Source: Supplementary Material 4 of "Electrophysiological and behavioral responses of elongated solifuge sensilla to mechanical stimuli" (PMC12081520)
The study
The authors test whether the very long, thin sensilla (hairs) on the femur and tibia of the 4th walking legs of solifuges (camel spiders) have a mechanosensory function. They use electrode recordings at the hair base, filming of the hairs, and behavioral tests, with sound from a nearby speaker or puffs of air as stimuli.

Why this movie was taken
It is a check on the air pressure stimulus. An experimenter with narrowed lips blows short bursts (under 1 s each), from about 23 cm in the recording protocol, at a solifuge, probably Eremobates pallipes. The movie opens with a title card, then shows one magnified view of a leg with hairs of several lengths; there is no fluorescent marker. The elongated sensilla studied are about 2.7-5.0 mm long. Leg segment, frame rate, scale and breath times are not given in the frames shown.

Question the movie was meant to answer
What, if anything, do the elongated sensilla do when forceful breaths are delivered?

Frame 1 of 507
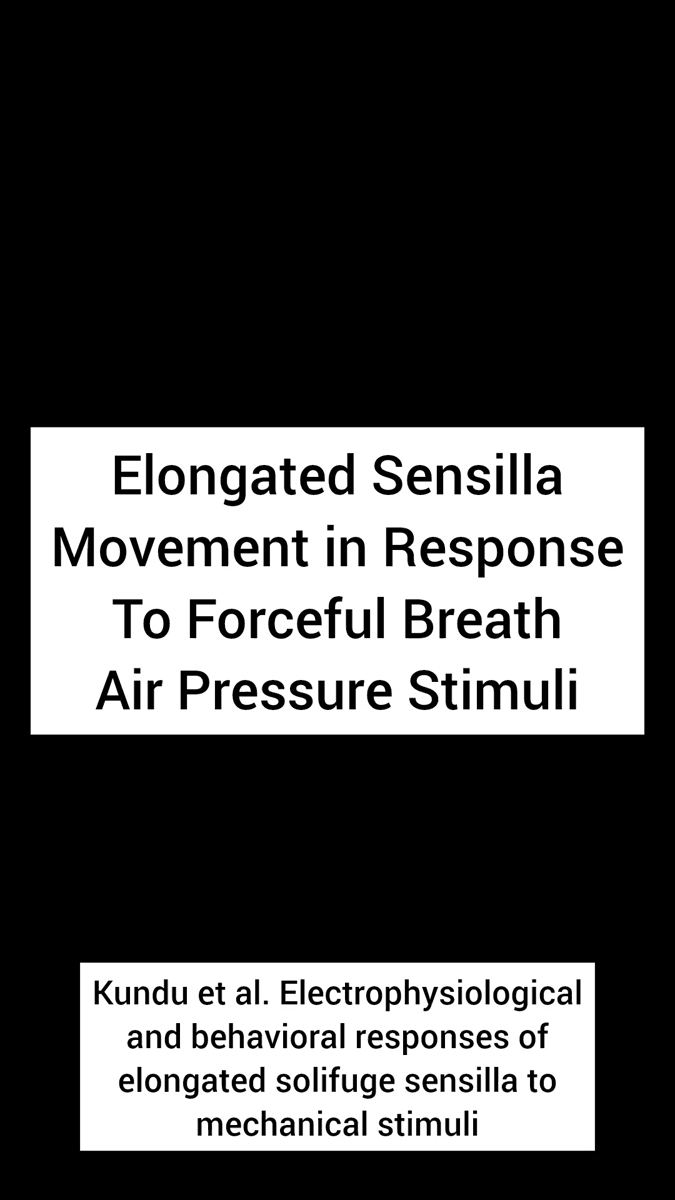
The system is a solifuge's fourth walking leg and the very long, thin hairs on its femur and tibia. In arthropod hair sensilla generally, a hollow cuticular shaft sits in a flexible socket and acts as a lever: when touch or moving air tilts it, the base presses on the tips of sensory dendrites, opens mechanically gated channels, and the neurons send spikes toward the central nervous system. Spiders and scorpions detect faint air currents with trichobothria, fine hairs in very compliant sockets, which solifuges lack, so their elongated sensilla could conceivably do a similar job. At roughly 2.7-5.0 mm, these shafts should reach beyond the slow air layer next to the cuticle and offer a long lever arm to drag, but whether they swing at the socket, bend along the shaft or stay still depends on stiffnesses not known here.

The breaths test that first mechanical step. Movement would show that the stimulus reaches and loads the hairs; it would not by itself prove that neurons fire, which is what the recordings are for. The sensilla's present state is unknown, because this frame is only a title card. Its wording announces movement, but no leg, hair or resting posture is visible yet.

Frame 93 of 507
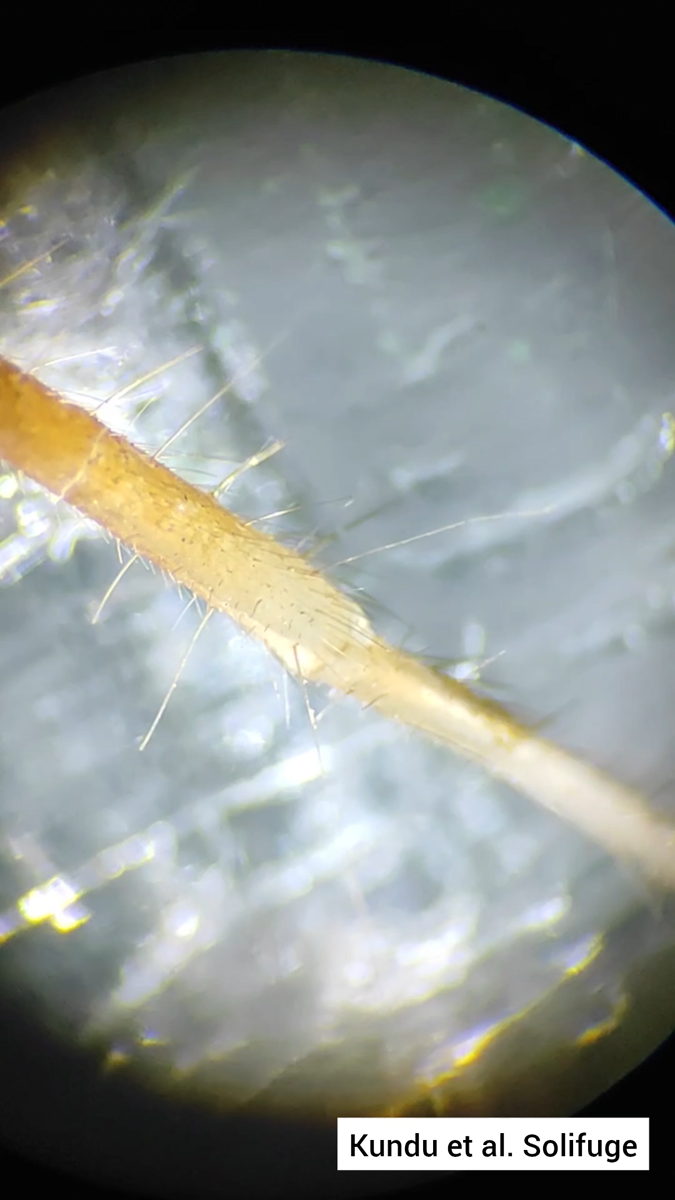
The leg carries hairs of very different reach, so one breath can load them unequally. Short hairs crowd the cuticle, stouter bristles stand out from both sides, and one much longer, thinner shaft rises near the end of the thicker segment, just before the joint with the narrower one. That shaft spans roughly two segment widths and is probably an elongated sensillum. The joint may be tibia to metatarsus, but the view does not settle this.

In moving air, drag torque at the socket grows steeply with hair length, while thinner cuticle bends more easily. The long shaft should therefore be deflected most, with the shorter hairs as a built-in comparison. It is nearly straight with a slight curve, which could be its resting form or a mild load.

This first view of the leg has no earlier posture to compare with, so no response can be claimed yet. A real deflection must be hair movement relative to the leg, since the whole leg could also shift.

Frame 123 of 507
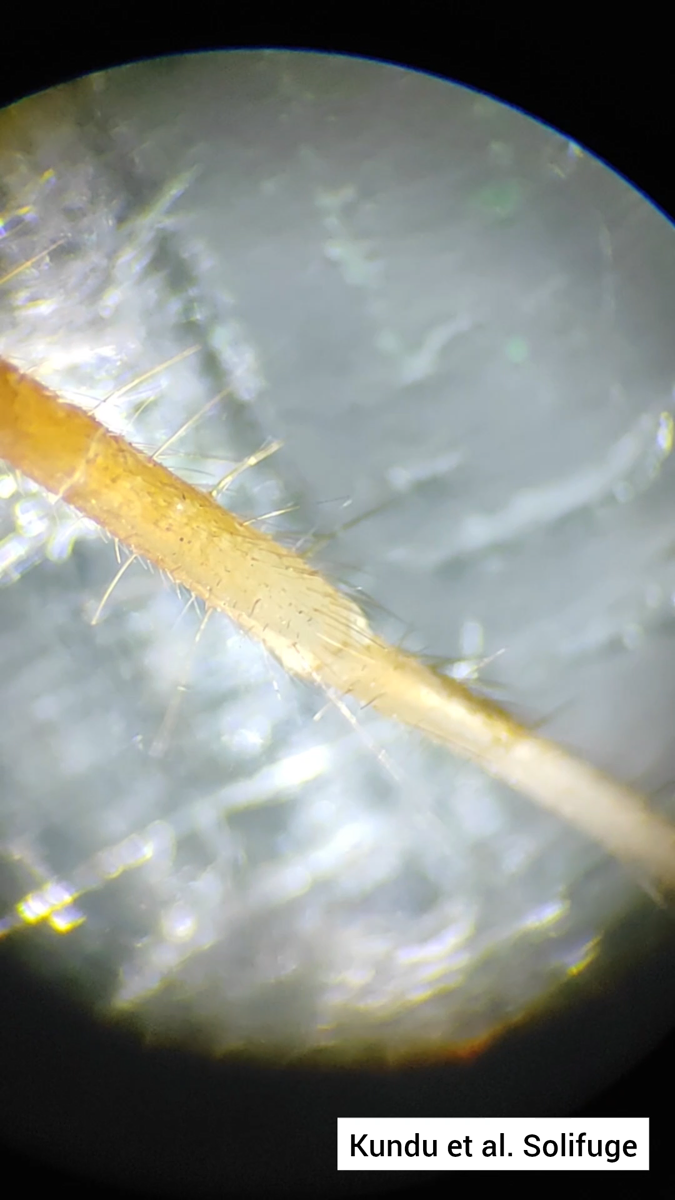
The longest hairs have been displaced while the leg stays put, as expected if a breath is loading them; the air itself is not visible. Between frames 101 and 103, a thin shaft beneath the joint swings about 20 degrees, from nearly perpendicular to the leg to a slant toward the leg tip, and the long shaft on the opposite side leaves view at the same moment, probably tilted out of focus. I earlier singled out one very long hair; this lower shaft is evidently a second.

The stout bristles tilt by about 2 degrees at most, so leg movement cannot explain the swing. The lower shaft stays fairly straight as its angle changes, suggesting rotation at a compliant socket more than bending along the cuticle, which would pass force toward any dendrites at the base.

The tilt is held without recoil right through 123, jittering by a couple of degrees from frame to frame, so drag has probably lasted the whole time. The lower hair grows fainter at some moments while it keeps this slant, so the fading does not show recovery. Before the push, from 93 to 101, the lower shaft was still creeping upright by about 1 degree, which hints that it was settling from an earlier disturbance.

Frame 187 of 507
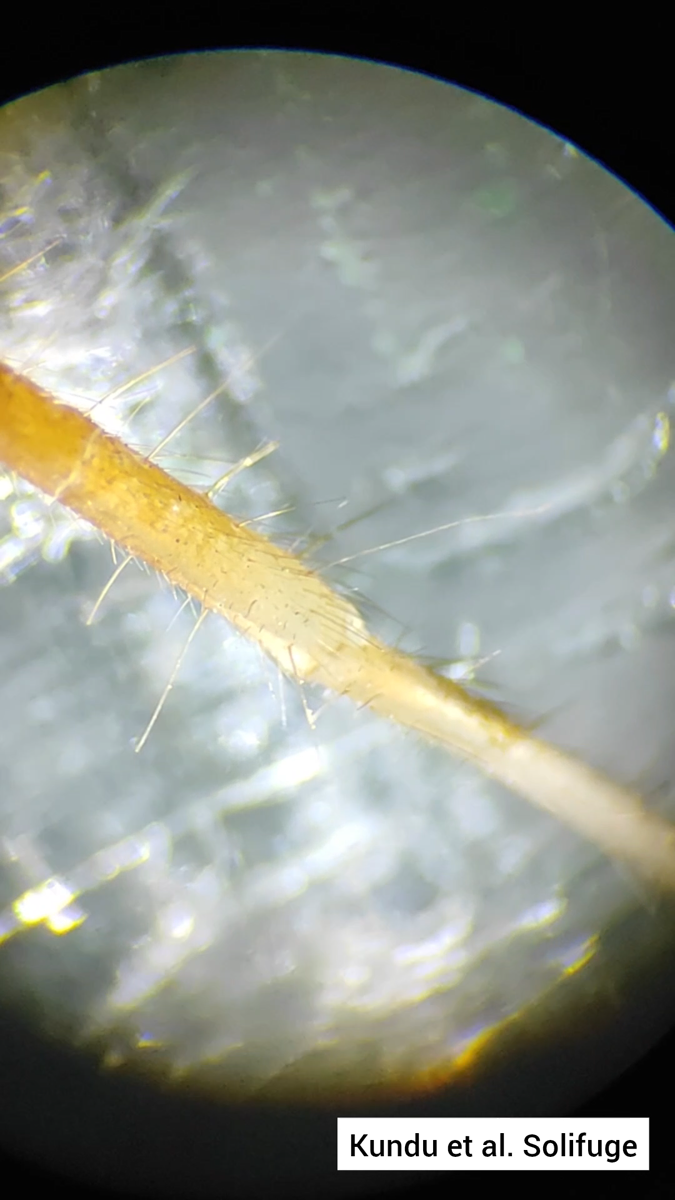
The elongated sensilla spring back and are deflected twice more, which is what an elastic socket would do under separate bursts of air. The first tilt ends abruptly: the lower shaft returns by nearly 20 degrees between 124 and 126, and the long opposite shaft is back in view at 126. A short, complete push follows at 138 to 141, with the lower shaft as far over as before and its partner gone. The partial lean at 144 is the tail of that push, with the hair already swinging back. From 162 to about 184 both are loaded again, and by 187 both are close to their earlier posture.

Recoil has two parts. After the quick swing, the lower shaft creeps the last few degrees upright, from about 146 to 160, and never overshoots. The opposite shaft reappears leaning slightly toward the leg tip and settles over the same frames. This slow tail could be air still dying away, or viscoelastic socket cuticle; hair sockets elsewhere are modelled with a viscoelastic membrane [PMC8941402]. Because the leg does not move, the return is probably passive and readies the hair for another stimulus.

A thinner, mid-length hair farther up the underside blurs and tilts by up to about 10 degrees during the pushes and sharpens on return, so the earlier fading probably reflected movement too. Whether the neurons fire remains unseen.

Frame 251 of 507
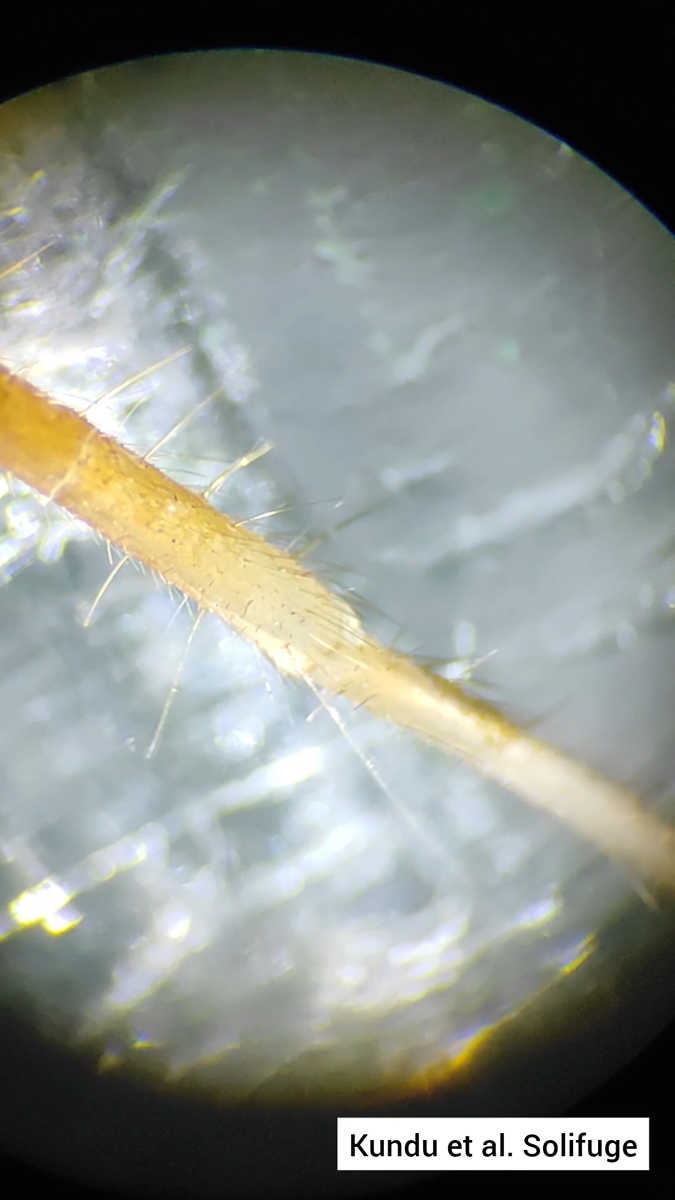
The elongated sensilla go through another cycle of loading and recoil, then are pushed over again and held, so the sockets show no visible loss of spring. The lower shaft slants toward the leg tip at 198 and 208, stands steeper at 219 as its opposite partner reappears, then slants again from 230 to 251 with the partner gone. At 240 it eases to a steeper angle without returning, probably because flow weakens within a breath; its doubled outline at 208 could be vibration.

The response appears graded with hair form: the mid-length hair farther up the underside tilts only slightly, while the stouter bristles hardly move. This fits greater drag torque or softer sockets in the longest hairs.

The lower shaft looks far longer when deflected, so at rest much of it probably lies out of focus or points along the line of sight. My earlier rotation reading therefore rests on projected angles, and some bending remains possible.

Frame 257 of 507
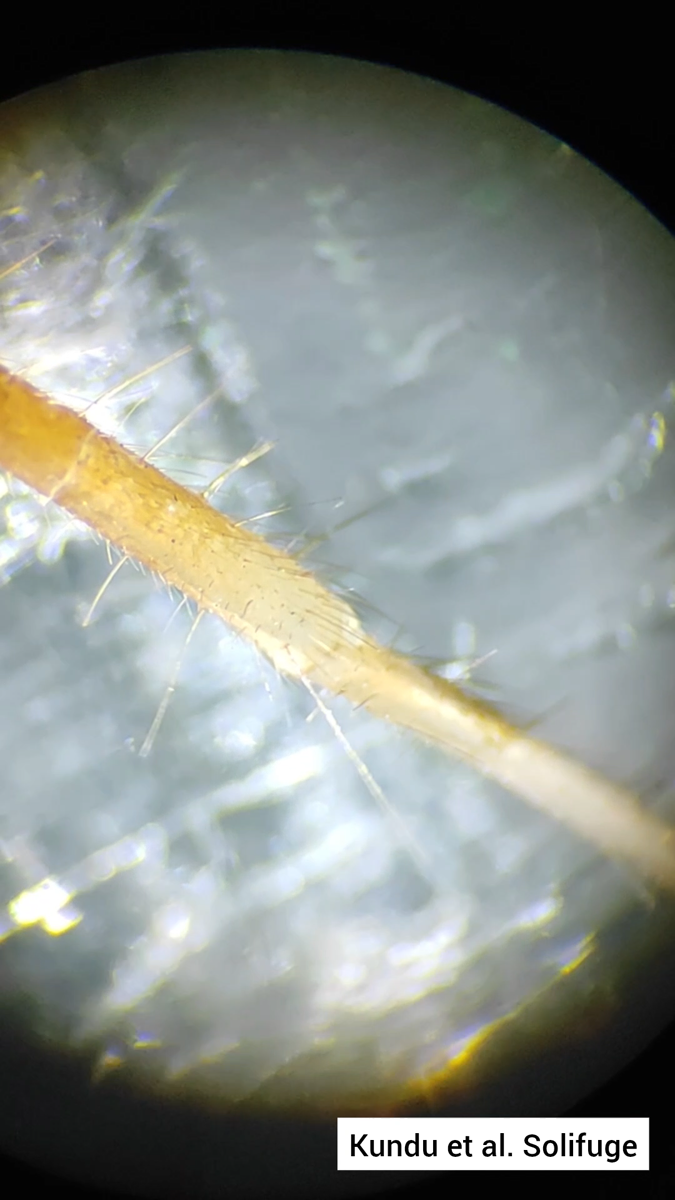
The lower elongated sensillum stays pushed toward the leg tip and quivers about that tilt, as a light shaft on a springy socket would in unsteady flow. It never swings back to its upright stance, and its opposite partner stays out of view, so the breath is probably still loading both. The lower shaft is crisp at 252, broad or doubled at 253 and 255, and crisp again at 256. This supports the vibration I suspected at 208, although blending of video frames could also double a moving hair.

By 257 the shaft is only slightly steeper than at 251, a change close to the size of the quiver, so it does not show recovery. The mid-length hair farther up the underside shifts only slightly at its tip, while the stouter bristles and leg hold still.

Any dendrites at the base would therefore probably feel a steady tilt with a small ripple on top; whether the neurons follow either is not visible here.

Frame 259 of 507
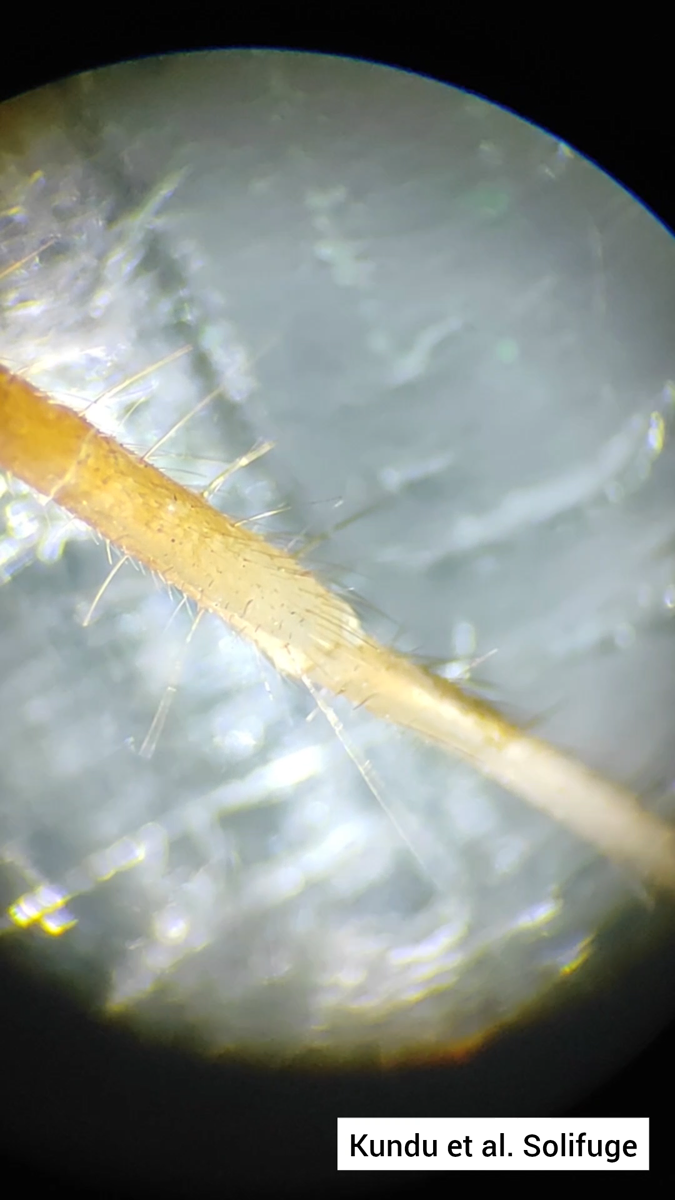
The lower elongated sensillum stays loaded and keeps quivering about its tilt toward the leg tip, with no swing back to its upright stance. Its shaft turns faint at 258 and is clearer again at 259, with a slightly doubled stretch nearer the base. The opposite long shaft remains out of view, so the same breath is probably still pushing on both.

The mid-length hair farther up the underside now seems to share the quiver: its outer part is single at 257 and splits into two close outlines at 259. Blending of video frames may create the double image, but the stout bristles and leg stay single and still, so camera shake is unlikely. Unsteady drag therefore probably reaches this hair too, with a smaller swing because its shaft is shorter or its socket stiffer. This refines the graded response seen earlier, but two frames cannot give a vibration rate or show recovery.

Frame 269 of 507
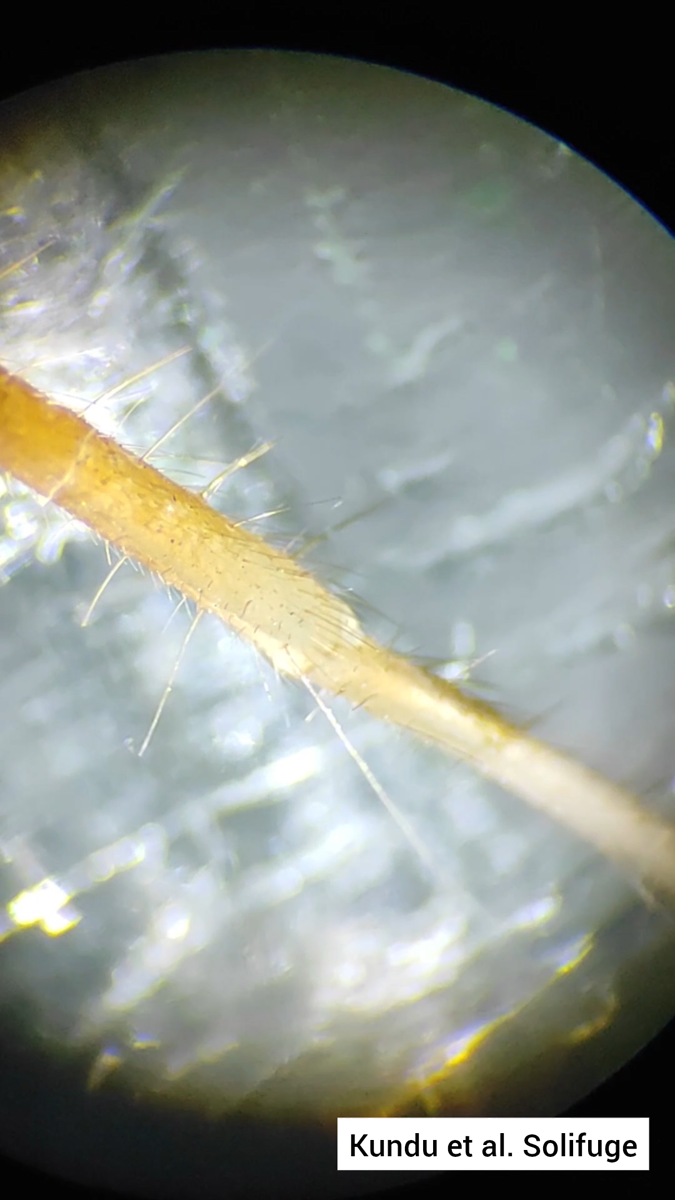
The lower elongated sensillum is driven farther toward the leg tip, then eases back to about its earlier held tilt, probably because airflow surged and weakened within the breath. Its shaft splits into two outlines at 261, lies closer to the leg at 262, and stays faint and strongly slanted through 267. By 269 it is sharp and steeper again, but not upright, and its opposite partner is still out of view, so this is partial unloading and not full recovery.

The mid-length hair farther up the underside stays broad or doubled through 267 and becomes a single crisp line at 269. Both hairs steady together while the stout bristles stay sharp throughout, so a shared drop in unsteady drag is more likely than refocusing, although the lighting also shifts.

The socket's spring therefore seems to balance drag at several tilts instead of flipping between two positions. Such graded displacement could carry information about flow strength, but no neural response is visible here.

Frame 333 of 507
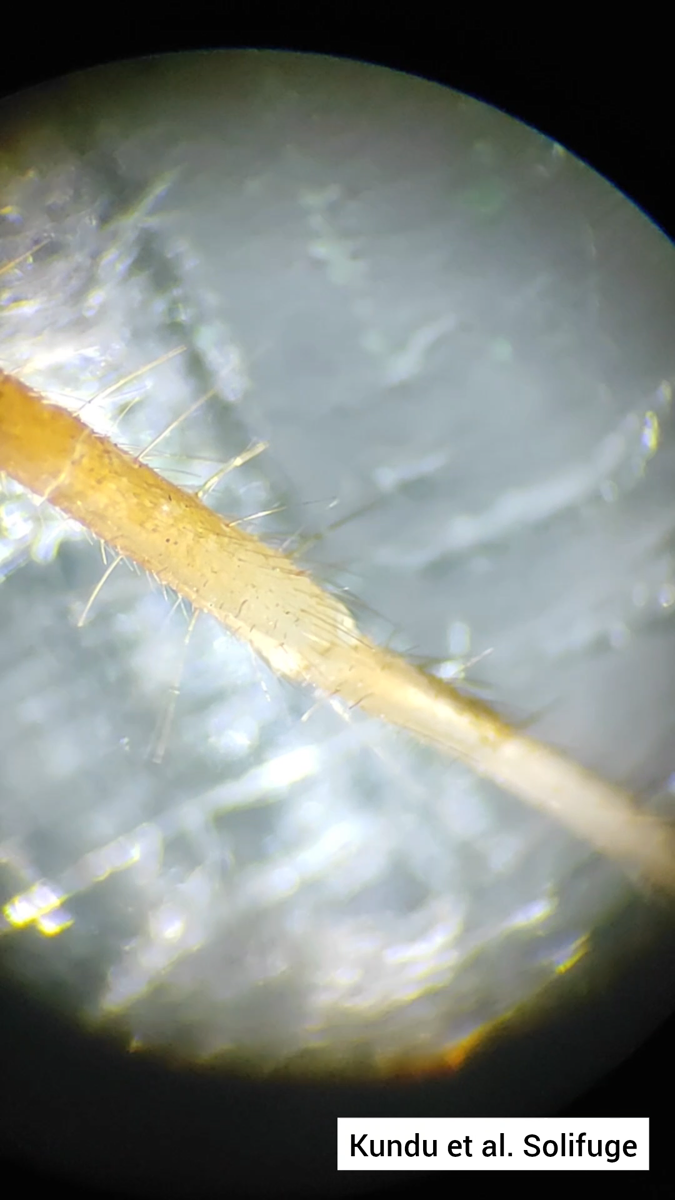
The elongated sensilla recoil fully from the long breath and then go through a weak push and a stronger, two-peaked one before a third is on them, so their sockets still show no visible loss of spring. The lower shaft steepens quickly from 271 to 274, then creeps the last 4 to 5 degrees upright through 288 without overshooting, and its opposite partner is back by 274. The push that tilted them had lasted from 229 to about 271.

From 289 to 293 the lower shaft leans moderately, and it only partly recovers: through 303 it stays short of its rest angle and its partner is barely seen, so some drag probably remained. From 304 it is pushed far over, eases near 310, and is pushed over again by 314. By 320 it is steep, with the partner clearly visible.

A new push builds from about 327, more gradually than the earlier ones, and at 333 the lower shaft is near its deepest tilt, faint beyond its base, with the partner gone. The mid-length hair splits into separated faint outlines at 333 while the stout bristles tilt by only about a degree, so it is swinging too. Such repeatable recoil would let a hair register successive gusts separately, if its neurons respond, but gusts that follow before recovery is complete would merge.

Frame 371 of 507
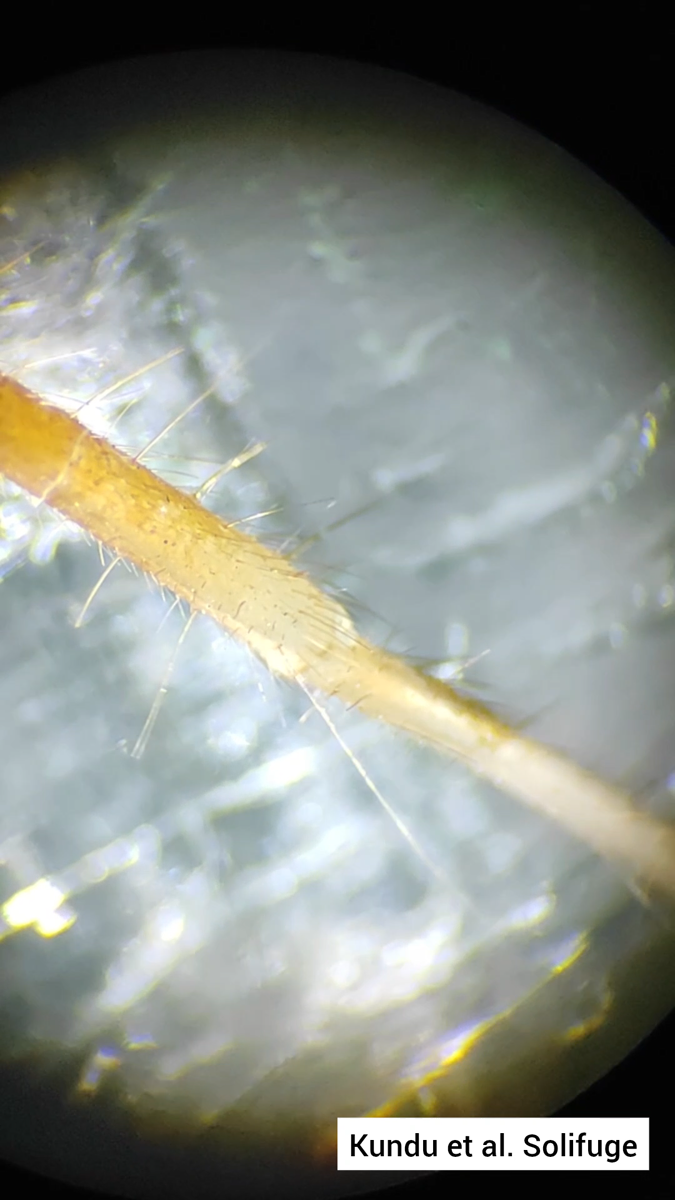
The elongated sensilla complete another recoil and are loaded again, so the sockets still return the shafts after many bursts. The lower shaft is a clear, strongly slanted line at 339, showing that the burst that was on it at 333 was still pushing it over. By 346 it has swung steeper and its opposite partner is back in view, and it then creeps the last few degrees upright through 355. At 358 the lower shaft slants toward the leg tip again within about two frames and the partner is gone, a state held through 371.

The tilt is deepest at 359, right after onset, and then stays about 25 degrees from rest. At 371 it is about as far over as at 339, within the frame-to-frame jitter, so there is no sign that this breath is weaker. The shaft is faint at 358 and 365 but sharp at 371; this probably reflects whether it happened to be moving during that frame and does not show that the quiver has died down. The mid-length hair blurs at 365 and still looks slightly doubled near its tip at 371, while the stout bristles tilt only about 2 degrees, so flow is probably still loading it. Whether the neurons adapt across bursts cannot be seen.

